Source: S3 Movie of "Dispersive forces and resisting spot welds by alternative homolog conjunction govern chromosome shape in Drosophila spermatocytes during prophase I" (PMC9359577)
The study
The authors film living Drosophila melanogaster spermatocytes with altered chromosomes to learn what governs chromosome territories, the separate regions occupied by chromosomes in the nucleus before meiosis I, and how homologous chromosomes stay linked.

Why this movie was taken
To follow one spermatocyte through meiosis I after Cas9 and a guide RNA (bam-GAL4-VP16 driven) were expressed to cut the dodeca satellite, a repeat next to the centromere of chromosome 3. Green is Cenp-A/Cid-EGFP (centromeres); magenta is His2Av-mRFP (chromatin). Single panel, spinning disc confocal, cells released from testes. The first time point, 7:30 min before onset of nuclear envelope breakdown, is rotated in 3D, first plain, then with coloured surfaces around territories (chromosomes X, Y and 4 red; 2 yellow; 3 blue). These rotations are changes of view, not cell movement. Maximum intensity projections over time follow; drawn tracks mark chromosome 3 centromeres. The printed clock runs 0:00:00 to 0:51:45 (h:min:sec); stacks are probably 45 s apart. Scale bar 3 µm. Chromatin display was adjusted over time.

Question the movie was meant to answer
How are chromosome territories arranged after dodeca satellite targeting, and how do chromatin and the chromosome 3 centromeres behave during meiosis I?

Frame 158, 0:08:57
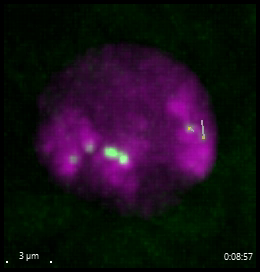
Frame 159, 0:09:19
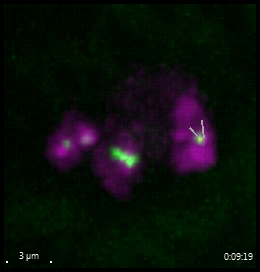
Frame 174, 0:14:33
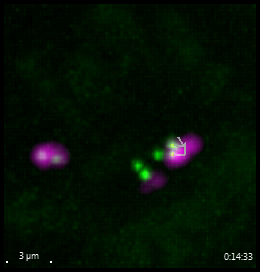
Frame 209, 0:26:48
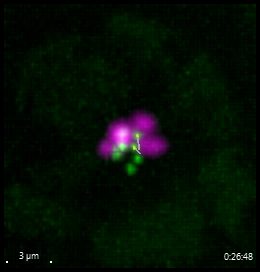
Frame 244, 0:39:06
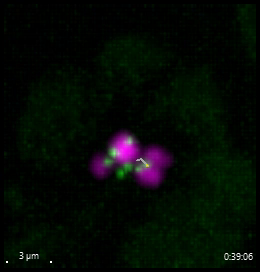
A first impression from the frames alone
The two chromosome 3 masses reunite and then hinge like a V with the centromeres near the vertex, while chromosome 2 stays one body. After envelope breakdown the two masses meet and travel together. They open into a V at about 18:03, 23:38-32:04, 37:42-40:30 and 46:08, and close at about 20:50, 34:53 and 43:19, without ever drifting apart. Chromosome 2, in the same cell, condenses to a rounded mass with no comparable V. This suggests that dodeca targeting leaves a flexible link near the centromere: long enough to let the arms occupy separate territories, strong enough to carry both through the spindle. The link could be decondensed or under-replicated satellite, repaired DNA, or protein bridging of broken ends. The link itself is not visible, and closing may partly be a change of viewing angle.

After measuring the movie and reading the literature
Cut chromosome 3 stays linked, with two lobes
In the one cell filmed, chromosome 3, targeted for cutting beside its centromere, rejoins into a two-lobed body that moves as one and goes to one pole, which the authors already describe; whether the V it forms truly opens and closes cannot be told from flat projections.

In these spermatocytes chromosome 3 is targeted for cutting beside its centromere, and its single territory becomes two. The reader saw the two masses reunite, then hinge like a V with the centromeres at the point, and inferred a flexible link.

First, what could not be tested. The movie is one cell shown as flat projections. None of the five other movies opened films a targeted cell, or a free uncut autosomal bivalent, through meiosis I. A 3D hinge, its cause and its repetition are therefore untested.

The reunion is real in this cell. Chromosome 3 is one object in 19 of 19 printed stacks tested at frames 164-200 and in 6 of 6 at 246-256. Three of the four claimed V episodes are supported: 18:03, 23:38-32:04, and more weakly 37:42-40:30. The fourth, at 46:08, is not: one peak, and a convex outline at every threshold.

The closing is weaker. Only one of three claimed closings, at 43:19, shows a single peak. At 34:53 two close peaks remain, and at 20:50 the two lobes lie nearly in line with the centromeres, as a turned V would. Chromosome 3's peak brightness relative to its total rises as its outline becomes convex (rank correlation 0.91, 18 stacks). Lobes stacking in depth would do this; so would true folding or blur.

Chromosome 2 is more convex while free, but it is elongated, and overall mean solidity hardly differs (0.93 against 0.94). It also differs in a second way: its centromeres are 1.3-1.4 µm apart, while those of chromosome 3 nearly coincide and both go to the upper pole. Arms trailing from such centromeres could form a V without a special joint. This is inference, and the early Vs come before stable attachment is shown. An uncut chromosome 3 territory is already dumbbell-shaped (one cell).

The paper already makes the central point. Its text reports residual interconnections. S1 Text, citing this movie, describes 'a bi-lobed chromosome mass that displayed concerted movements', same-pole segregation, and repair that interlinks fragments; its Fig A shows the V in this cell. The authors found chromosome 3 abnormalities in 27 of 28 cells, without counting this shape. Repeated opening and closing is not discussed in the passages found. Linked broken fragments are also known in fly neuroblasts.

Verdict: the residual link is well supported and already published. A specially flexible hinge is unproven, and what the link is made of cannot be told here. Lobe angles in 3D, in targeted cells and in uncut bivalents attached to one pole, would decide.

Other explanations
(1) Change of view in a projection explains much of the opening and closing: about 60%. For: peak/summed signal tracks solidity (0.91), and 20:50 looks in line rather than closed. Against: real folding, blur and ongoing condensation give the same sign, and chr2 at saturation cannot serve as reference.
(2) A special flexible hinge at the cut site: about 12%. For: chr2 stays more convex while free. Against: chr2 also differs in centromere placement; only 1 of 3 closings is clear; one cell.
(3) Ordinary two-armed shape contributes: about 50%, not exclusive. For: control chr3 territory is dumbbell-shaped (1 cell), and lobes occur in S18 without this cut. Against: S18 bivalents are conjoined, and chr2 in this cell shows no clear V.
(4) No link, lobes together by chance: below 5%; they are one object in 19 of 19 stacks after condensation.

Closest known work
Nearest: PMC9359577 (opened, the source): same cell, same residual link, same bi-lobed mass moving as one, same-pole segregation. Left as new: only the repeated change of the V, which I cannot show to be real 3D motion.
PMC7886193 (opened, passages): in Drosophila neuroblasts, acentric fragments are joined to their centric partners by a DNA tether (it cites earlier work I did not open). Same: broken parts remain linked in division. Differs: mitosis and an acentric fragment.
PMC5957430 (opened, passages): kinetochore dynamics in spermatocytes without cutting; background only, no V described in those passages.

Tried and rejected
Hinge angle as a time course: rejected; only projections exist, peak picking is unreliable at 184-186, and chr2 and XY4 touch chr3 after 202. Mean solidity as a chr3-chr2 contrast: fails (0.93 against 0.94). Threshold test at 46:08: came out against the V, and corrects my earlier note of reduced solidity there. Brightness test: repeated on a gain-independent ratio, suggestive only. Low solidity alone is not a V: frame 164 has 0.81 while the lobes are still condensing together. S8, S13 and S18: not free normal bivalents, so no V frequency.

